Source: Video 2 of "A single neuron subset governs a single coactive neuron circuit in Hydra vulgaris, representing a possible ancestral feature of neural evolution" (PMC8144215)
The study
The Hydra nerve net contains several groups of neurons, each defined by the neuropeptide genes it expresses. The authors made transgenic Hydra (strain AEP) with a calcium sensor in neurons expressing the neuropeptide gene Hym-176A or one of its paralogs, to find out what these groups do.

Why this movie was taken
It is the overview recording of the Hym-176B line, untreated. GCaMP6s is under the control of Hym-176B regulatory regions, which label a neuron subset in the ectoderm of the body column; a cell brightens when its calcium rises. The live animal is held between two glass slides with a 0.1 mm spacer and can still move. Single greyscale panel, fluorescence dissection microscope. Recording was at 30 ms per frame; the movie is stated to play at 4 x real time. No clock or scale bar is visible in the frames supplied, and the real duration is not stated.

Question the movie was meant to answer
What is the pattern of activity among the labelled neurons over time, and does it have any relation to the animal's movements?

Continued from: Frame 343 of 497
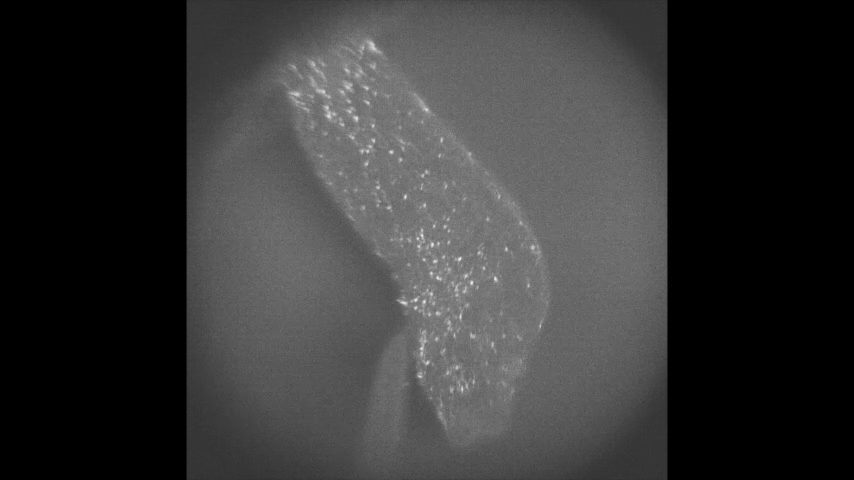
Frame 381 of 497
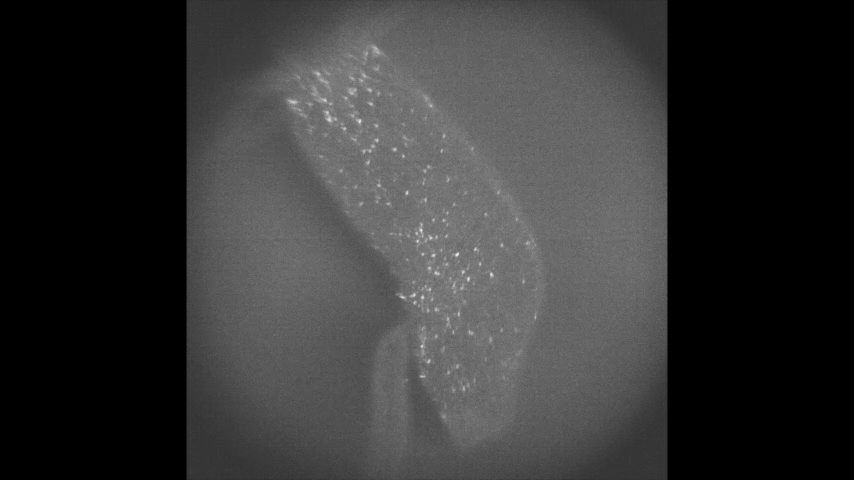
The Hym-176B neurons are clearing calcium after the latest joint pulse, and the polyp is still re-extending its lower column. Signal fell gradually from just below the tentacles to the lower column. Flank cells and thin neurite-like streaks were lost first, while brighter cells persisted at matching positions. No new joint rise is evident, although the gap is now about as long as the previous two.

Starting about three frames after the pulse, the head and the cells below it moved toward the foot while mid-column cells barely moved. Within 12 frames the upper column had packed by about 3% and widened by about 2%, which is probably a weak local twitch, the clearest since pulses became widely spaced; the previous pulse was followed by a smaller one. Bending or tilting of the head could add to it. The packing persisted and grew slightly instead of springing back.

Late in the fade, mid-column cells crept toward the head and the lower tip moved the other way. Spacing in the lower column therefore increased by about 4%, as expected if longitudinal muscle there is still losing tension. With the upper column packed, total length changed little.

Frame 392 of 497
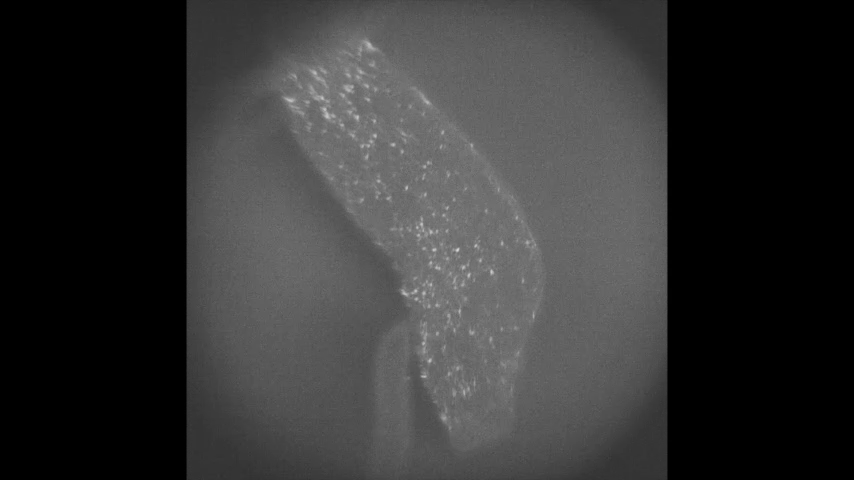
The Hym-176B neurons have fired together again after their longest silence since regular pulsing began, about a quarter longer than the previous two gaps. The cells looked abruptly dimmer early in the interval, but tissue and background dimmed in the same single frame, so that was a change in image brightness and not calcium. Apart from it, calcium was nearly level before the pulse. It then rose within the last two movie frames from just below the tentacles to the lower column. Flank cells and thin neurite-like streaks near the foot reappeared, again with no visible travelling wave. The rhythm has now slowed twice, so I should revise my single step-down: drive to the pacemaker is probably waning in stages.

Before this pulse, the head, upper column and mid-column moved headward together while cells near the foot hardly moved. The lower column therefore lengthened by about 4% and narrowed slightly, and the packing of the upper column that followed the last pulse was not undone. The longer silence probably let longitudinal tension near the foot decay further. The cells brightened at a length that had just been growing, so packing cannot explain the rise. No shortening is visible yet.

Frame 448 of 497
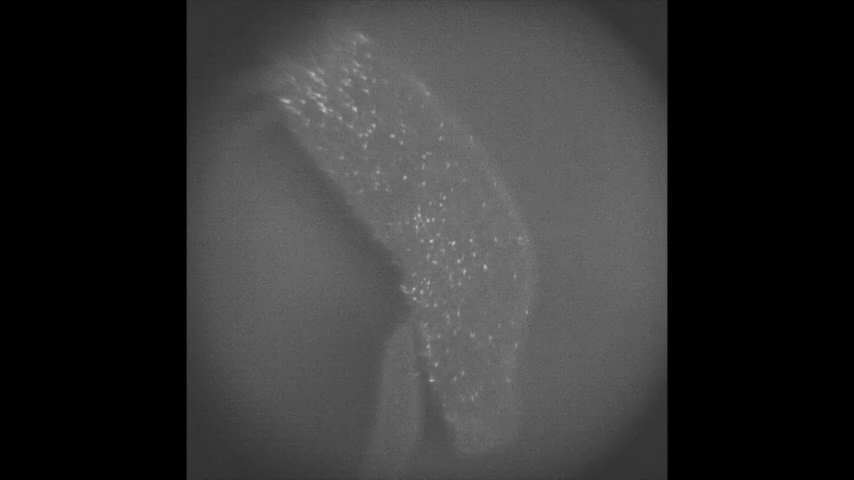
The Hym-176B neurons are in their longest silence since the regular pulsing began, and the polyp is re-extending. Calcium stayed high briefly after the last pulse, then fell from just below the tentacles to the lower column. Flank cells and the thin streaks near the foot faded most, while bright cells persisted at matching positions. No new joint rise is evident after a gap about a fifth longer than the previous one, supporting a pacemaker that is slowing further or stopping.

The pulse stopped the headward creep within two or three frames. Over the next dozen frames, cells of the lower column were displaced footward and the upper column packed by 1 to 2%, a very small response compared with the first contraction. Afterwards the bulging flank drew inward gradually. Late on, the head and mid-column cells moved away from the foot more noticeably, and the lower column lengthened by about 4% while narrowing. Narrowing with lengthening fits declining longitudinal tension, with endodermal circular fibres probably helping to squeeze the tube, although elastic recoil could contribute. The longer the gap, the further this relaxation runs before the next pulse can halt it.

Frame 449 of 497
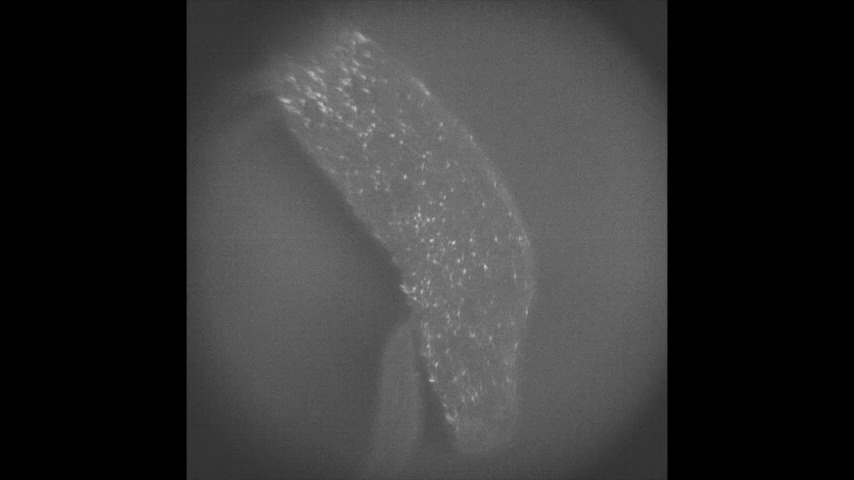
The Hym-176B neurons are starting another joint pulse, so the rhythm had slowed further rather than stopped. This silence was the longest yet, about a fifth longer than the one before. With the gaps lengthening three times, excitatory drive to the pacemaker is probably waning in stages, or each cycle takes longer to recover.

Within one movie frame, calcium rose from below the tentacles to the lower column. The gain is clearest in cells along the outer flank and in those along the edge near the foot, which had almost faded out; the brightest cells changed little. A less smoothed image may add to the faintest signals, but not to such clear gains along the edges. The extreme tip stayed dim. No travelling wave is visible, so slower firing has not broken up recruitment.

Matching cells kept their positions and the column its length, so packing cannot explain the rise. Any muscle response has yet to show.

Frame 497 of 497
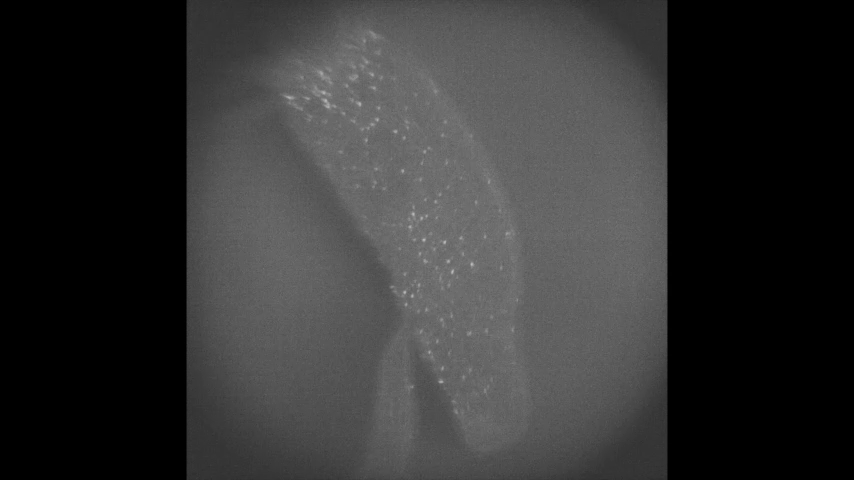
The Hym-176B neurons are clearing calcium after their last pulse, and the polyp is straightening as it relaxes. Signal stayed high briefly, then fell from below the tentacles to the lower column. Flank cells and streaks near the foot nearly vanished, while brighter cells persisted. The movie ends before this gap reaches the previous one's length, so whether the rhythm has stopped is unknown.

The headward creep again stopped within two or three frames of the pulse, with only about 1% packing of the upper column. Then head and lower end drifted to one side while mid-column cells drifted to the other, with little lengthening. That unbends the column, perhaps because longitudinal muscle on the concave side is releasing more tension, though passive recoil could do the same.

Over the whole recording, the labelled neurons fired together. The first pulses came before strong shortening, and each widely spaced pulse was followed by a halt or marked slowing of re-extension. Both fit firing that raises longitudinal tension. Pulse rate may matter through summation, but the first pulse alone accompanied a large contraction, so the muscle's state or another input must matter too. Timing alone cannot show whether these neurons command the muscle or follow another pacemaker.

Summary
Hydra shortens when ectodermal epithelial muscle fibres pull along the body axis. Here GCaMP6s reported calcium in Hym-176B neurons lying in that layer. One movie frame spans about 0.12 s (four 30 ms exposures), so the recording lasts about a minute. The polyp began long, slender and mostly quiet (frame 1). Joint pulses came at about frames 44, 67, 89, 111, 131, 150, 174, 204, 232, 264, 304, 343, 392 and 449. Gaps were 19–24 frames (about 2.5 s) during the burst, about 30 until 264, then 40, 39, 49 and 57 (up to about 7 s). The column shortened most after the first two pulses, became a squat, swollen sac, and reached its shortest near frame 165. It then slowly lengthened, narrowed and finally unbent. Each of the last eight pulses stopped or slowed the headward creep of the upper column within about 0.4 s. At frame 497 the polyp was still shorter than at the start. Muscle activity was not measured. Image brightness jumps at frames 255 and 382, background included, so amplitudes across those points are not comparable.

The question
The movie answers the first part clearly and the second largely. The labelled neurons fire as one population, from below the tentacles to the lower column, with no wave resolvable here (frames 45, 204, 264, 343, 449). In the paper's real-time excerpt the lower column trails the upper by at most about 0.07 s. Pulses cluster, then spread out. Firing relates to movement. Calcium rose about one frame before the head sped footward at frames 44–46 and again at 67–68, and the later pulses halted or slowed re-extension, with slight upper-column packing after 304, 343 and 392. Brightening before movement, at fixed cell positions, excludes tissue packing. Only one contraction episode was recorded, and whole-animal shifts at 95–154 confuse some frames. Causation is not shown. In the paper's procaine-treated animal of this line, joint pulses continue while the lower column hardly moves, so firing does not require contraction. In another animal of this line, cells below the head light up alone while the head end bends, so joint recruitment is not obligatory.

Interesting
1. The pulse rhythm slows in steps after contraction. The pacemaker may be losing excitatory drive or recovering more slowly. I am confident of the lengthening gaps, but not of their cause or generality. Record many bursts, and compare isolated column pieces with whole animals to locate the pacemaker.

2. The first pulse, after at least 5 s of silence, preceded a contraction that carried the head about a third of the visible column, whereas late pulses only halted or slowed lengthening or packed the upper column by 1–3%. Low pulse rate alone cannot explain this; muscle may respond less when already shortened or recently active, or another neuron group may help start the contraction. I am fairly sure of the contrast, but the explanation is a guess. Image muscle and neuronal calcium together, drive these neurons optogenetically in extended and contracted animals, and ablate them.

3. The extreme lower tip stays dim during pulses while cells just above it brighten (frames 304, 343, 449). Other work places a different contraction-burst subset, which expresses Hym-176C, in the peduncle (PMC11452936), so the Hym-176B subset may hand over there. I am moderately sure, since focus or low resting calcium could hide cells. Add a calcium-independent reporter, stain for both transcripts, and image the foot in focus.

